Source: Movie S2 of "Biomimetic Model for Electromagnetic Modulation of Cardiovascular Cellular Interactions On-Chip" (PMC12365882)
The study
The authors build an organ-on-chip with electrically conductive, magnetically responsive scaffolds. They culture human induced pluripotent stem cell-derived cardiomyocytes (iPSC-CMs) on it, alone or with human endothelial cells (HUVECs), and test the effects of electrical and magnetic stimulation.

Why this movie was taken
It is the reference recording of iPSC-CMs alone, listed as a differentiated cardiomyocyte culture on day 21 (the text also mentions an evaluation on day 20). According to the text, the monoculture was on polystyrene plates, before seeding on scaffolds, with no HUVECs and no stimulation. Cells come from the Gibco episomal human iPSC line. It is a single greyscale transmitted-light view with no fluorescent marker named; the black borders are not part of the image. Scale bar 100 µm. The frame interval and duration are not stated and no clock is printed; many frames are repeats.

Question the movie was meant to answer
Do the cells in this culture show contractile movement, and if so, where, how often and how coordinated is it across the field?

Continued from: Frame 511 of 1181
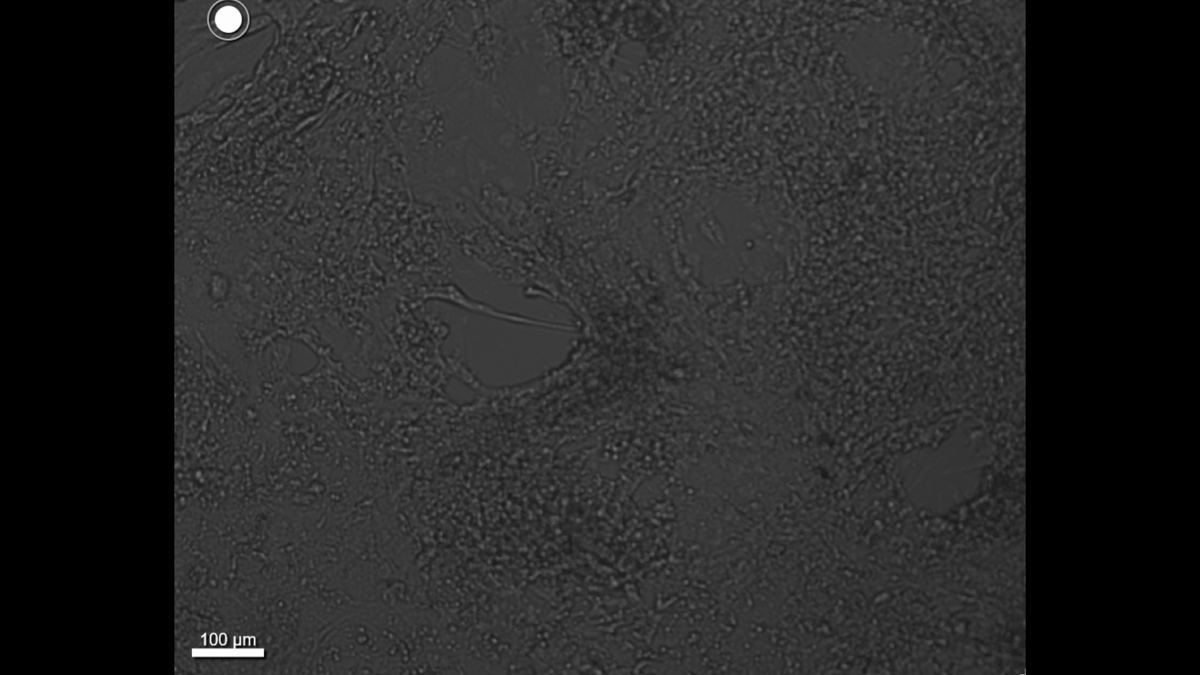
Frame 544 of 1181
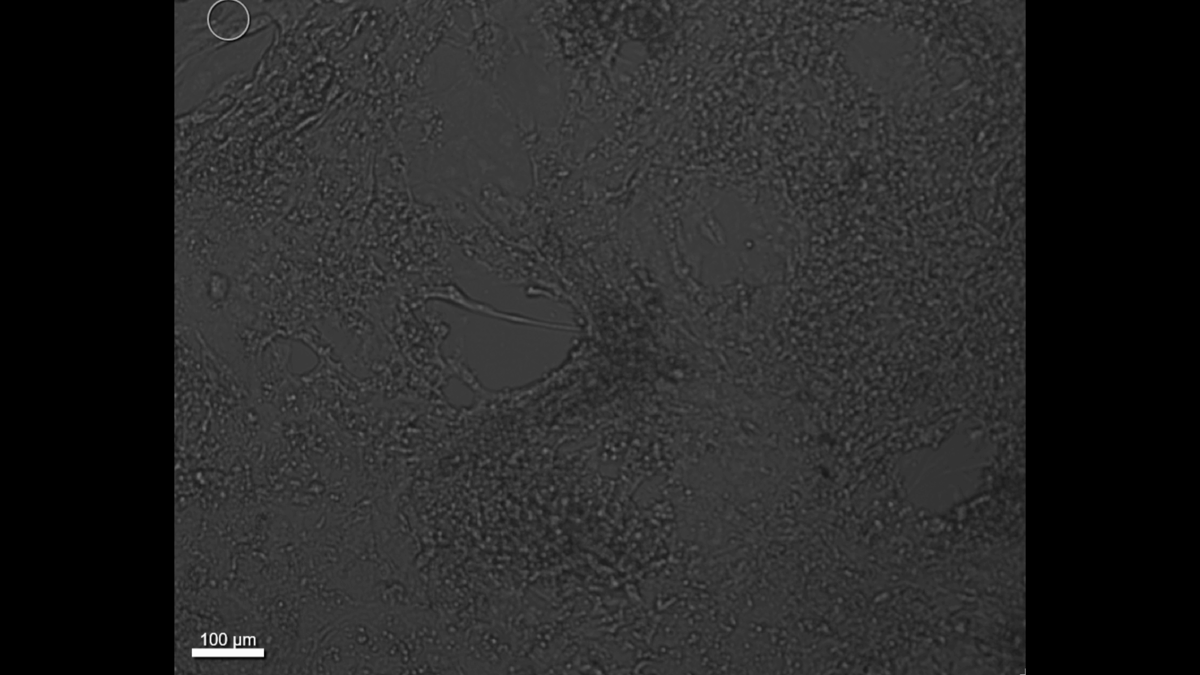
The cardiomyocytes pass the peak of the third complete beat and relax. Shortening is greatest around frames 511 to 517, half released by about frame 525, and gone by about frame 540. The granular patch then sits in its relaxed position again, with the smooth spaces reopened and the strand's anchored end carried back from the gap.

The release keeps its order: by frame 527 the distant sheet and the cluster's far side have nearly finished, while the gap's rim still holds about half its displacement and the granular patch beyond the gap about two thirds. Seeing this after each contraction makes a chance effect unlikely. The late regions may have longer action potentials, slower calcium removal or a different mechanical load; motion alone cannot choose among these.

The overlaid circle empties near frame 545, after the sheet has relaxed, with no new response.

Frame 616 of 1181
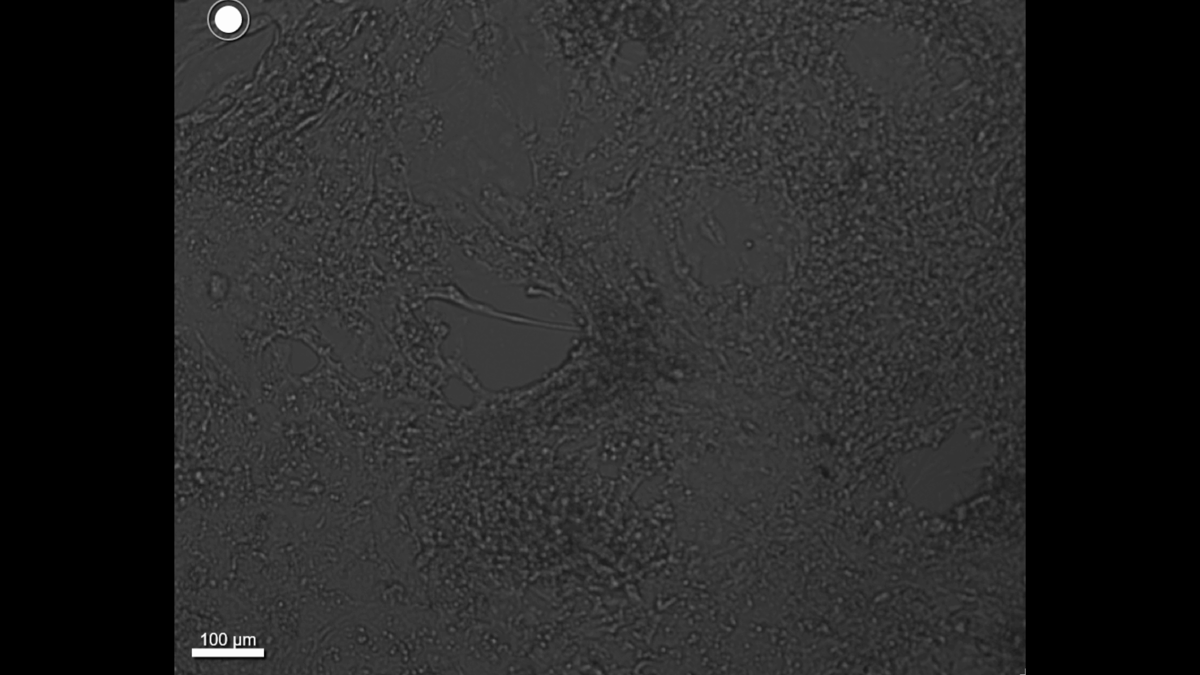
The cardiomyocytes are mechanically at rest, in the diastole after the third complete beat. Through frame 616, granular cells below the dense cluster keep their spacing around the smooth openings, the cluster does not gather inward, the distant sheet holds still, and the strand stays straight and attached.

This pause matches the earlier ones, in which the sheet stayed relaxed for roughly 125 frames, about 70% of each cycle. Single iPSC-cardiomyocytes that beat slowly also spend about two thirds or more of the cycle relaxed (PMC3984432), so a long diastole is ordinary for this cell type rather than a sign of failing excitation. Probably cytosolic calcium is low and pacemaker-like cells are approaching threshold, though an unlabelled view cannot show either.

The overlaid circle fills near frame 605 without a response.

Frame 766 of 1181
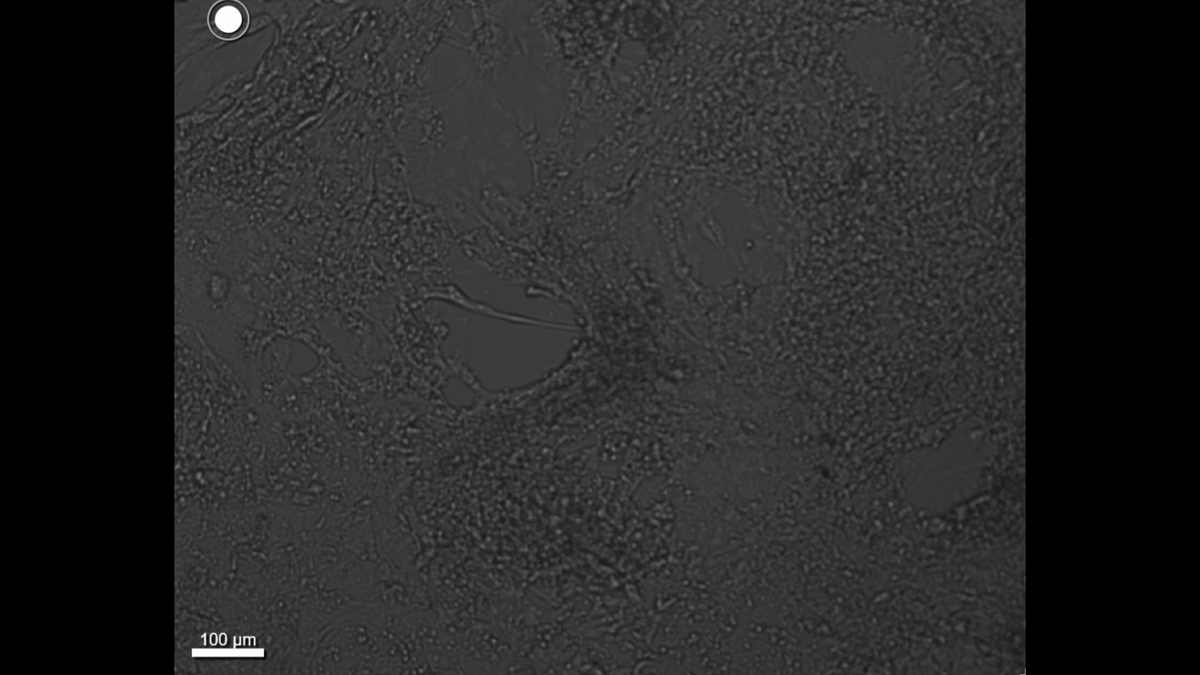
The cardiomyocyte sheet goes through a whole beat in this interval. After resting through frame 675 it is already contracting at frame 677, peaks around frames 689 to 695, is half relaxed by about frame 703 and is back at rest by about frame 715. Cells on the large gap's rim move nearly 4 µm into the gap and return, and the distant sheet moves about 3 µm inward and returns, so both the reach and the pattern match earlier beats.

Half-contraction falls about 176 frames after the previous one, keeping the rhythm. The distant sheet again lets go first and the rim later: at frame 701 the sheet is nearly relaxed while the rim still holds about three quarters of its displacement. A stable interval with an unchanged pattern suggests one dominant pacemaker region and the same coupled route each time, though the source itself is not resolved.

The sheet then rests to frame 766 in its earlier relaxed shape. The overlaid circle changes near frames 665 and 727, only the first of them near a beat.

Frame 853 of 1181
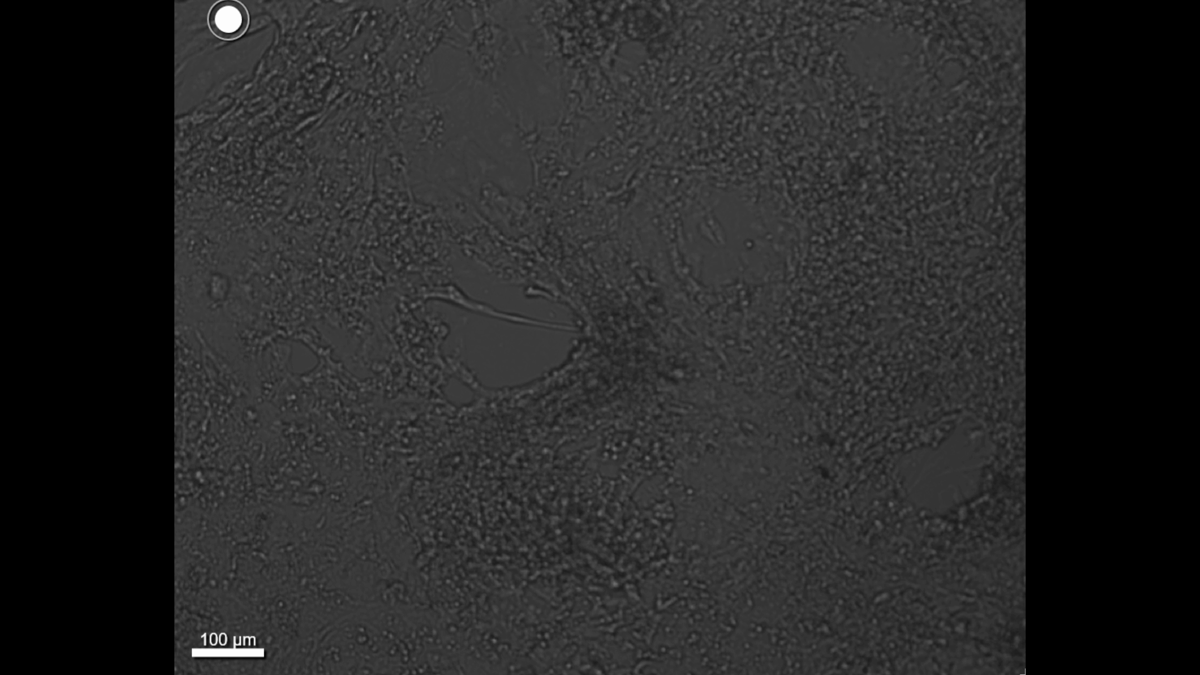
The cardiomyocyte sheet begins its next contraction at the end of this interval, after resting through frame 839. Slight movement appears at frame 841, and by frame 853 the distant sheet has moved about 2.6 µm of its nearly 3 µm inward, the cluster's far side about 2.6 µm, and the gap's rim about 2 µm of its nearly 4 µm. The rim covers its path later than the distant sheet, which fits a longer contraction at the rim or slack being taken up there before the edge is dragged into the gap.

Half-contraction falls about 173 frames after the previous one, within a few frames of the earlier spacings and within the limit set by images that refresh only about every six frames. The rhythm is therefore steady as far as the movie can resolve.

The overlaid circle fills near frame 847, after shortening has begun, whereas it changed before the earlier beats. A signal that can lag the contraction cannot be driving it, so effective pacing now looks very unlikely.

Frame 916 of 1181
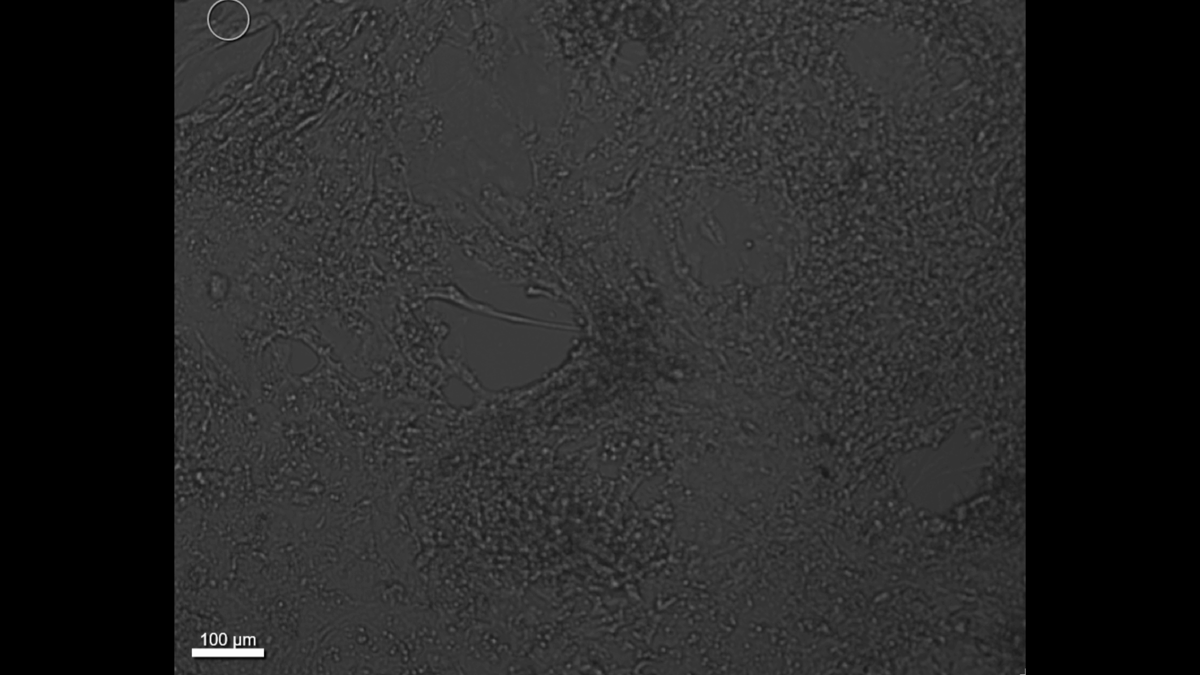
The cardiomyocytes complete the beat begun before frame 853 and return to rest. Shortening peaks around frames 859 to 865, with the large gap's rim nearly 4 µm from its resting place, and the sheet is relaxed by about frame 889. By frame 871 the distant sheet has lost about two thirds of its displacement while the rim and the granular patch beyond the gap keep nearly all of theirs, the same order of release as before.

From there to frame 916 the field is still: the surrounding granular cells neither close in on the thin patch nor draw away, and the strand stays anchored. Constant amplitude over successive beats suggests that the calcium released, and the force it produces, vary little from beat to beat, although neither is measured here.

The overlaid circle empties near frame 907, during rest, without a response.

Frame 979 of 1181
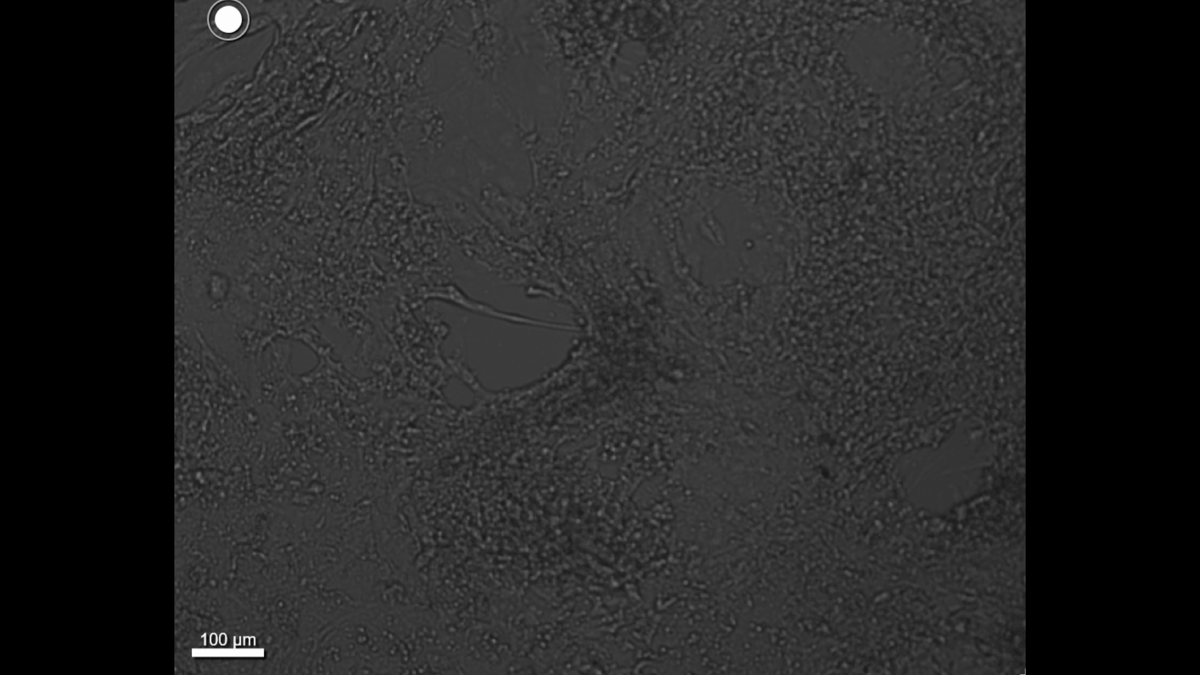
The cardiomyocytes stay at rest through this interval, the diastole after the latest beat. The dense cluster neither gathers nor spreads, the elongated cell and small dark body in the thin patch hold their places through frame 979, the distant sheet is still, and the strand keeps its length and anchorage.

The stillness falls where the rhythm of about 176 frames predicts it, so it supports regular beating rather than failed conduction. Probably calcium has been returned to the sarcoplasmic reticulum and out of the cell, and pacemaker-like cells are depolarising toward the next beat; neither is visible here.

The overlaid circle fills near frame 967 without a response.

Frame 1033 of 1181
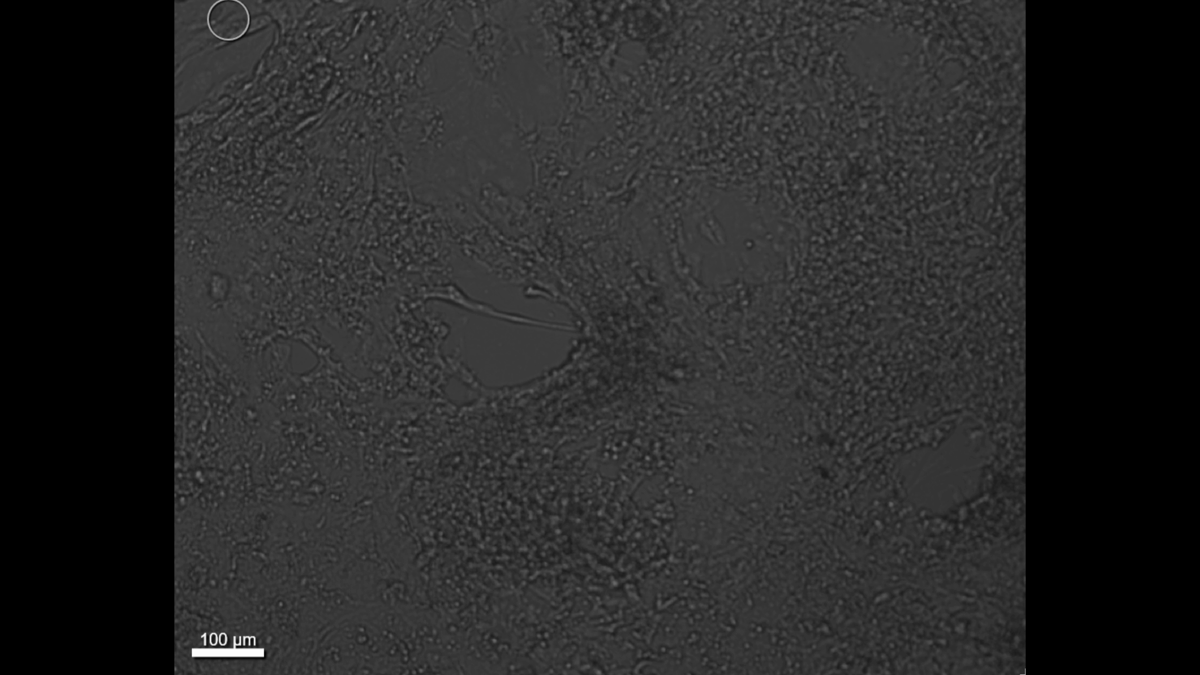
The cardiomyocyte sheet contracts at the end of this interval, again on time. It rests through about frame 1019, starts to move between frames 1021 and 1027, and by frame 1033 has reached most of its full shortening: the large gap's rim has moved about 3 µm into the gap, and the cluster's far side and the distant sheet about 3 µm each. The elongated cell in the thin patch is carried along by up to about 2 µm, while flat cells in the patch between the cluster and the distant sheet barely move, so this is tissue strain rather than stage drift.

Half-contraction falls about 179 frames after the previous one. Probably a rise in calcium has again spread through the coupled sheet and set myosin pulling in separate regions almost together. The strand's anchored end moves with the rim toward the strand's other end, so the strand is slightly unloaded.

The overlaid circle empties near frame 1027, when the contraction has already begun, so it does not trigger the beat.

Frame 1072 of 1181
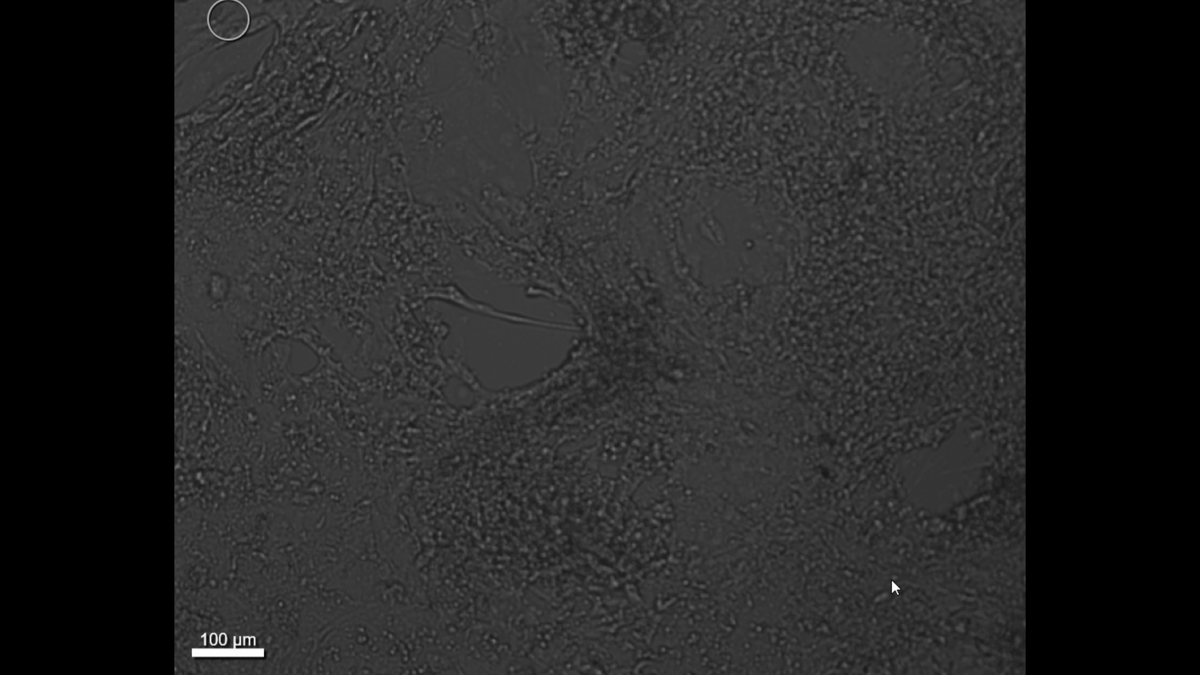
The cardiomyocytes complete the beat begun before frame 1033: shortening peaks around frames 1041 to 1047 and the sheet is relaxed by about frame 1069. The gap's rim returns by nearly 4 µm, the smooth spaces among the granular cells reopen, and the strand's anchored end is carried back about 3 µm, drawing the strand out to its resting length. The distant sheet leads once more: by frame 1047 it has lost about two thirds of its displacement while the rim is still at its peak.

The confirmed contraction and release keep both the rhythm and the regional order of earlier beats, so this tissue behaves as a coupled sheet with a stable pacemaker and stable regional differences in relaxation.

A mouse pointer appears near frame 1071, so this is probably a screen recording. Evenly spaced beats argue that playback ran steadily, but its speed relative to real time is unknown, so frame counts still give no true rate.

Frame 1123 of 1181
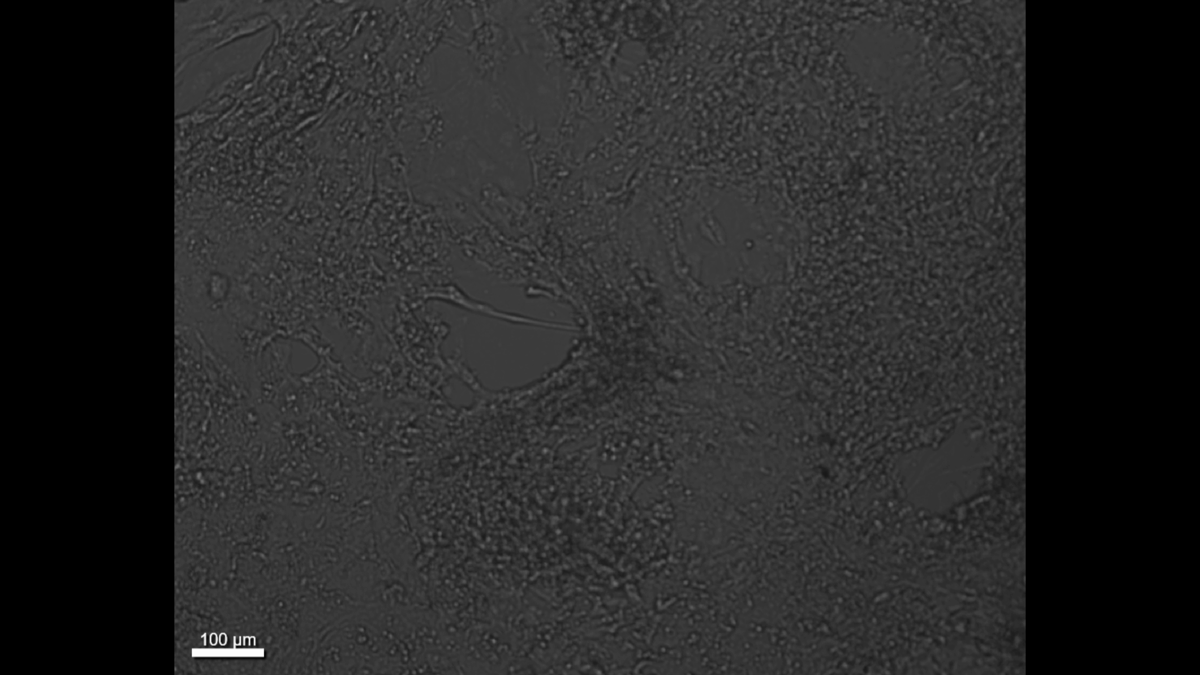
The cardiomyocytes rest through this interval, in the diastole after the latest beat. In the densely packed sheet farther from the strand, cells around the second opening keep their spacing, the rim neither closes in nor draws back, and the fine lines crossing the opening stay in place through frame 1123. The dense cluster and the strand's anchorage are also still, so the pause is shared across the field, as expected when one rhythm drives connected tissue.

Stillness here does not mean that the distant sheet is passive, since parts of it have shortened inward by almost 3 µm in earlier beats; the second opening's rim as a whole shows little net shift even then, so it may be firmly anchored or pulled evenly from both sides.

The pointer moves and disappears, and the overlaid circle is gone soon after, so the circle probably belongs to the recording or playback controls. The beats are then most simply read as spontaneous.

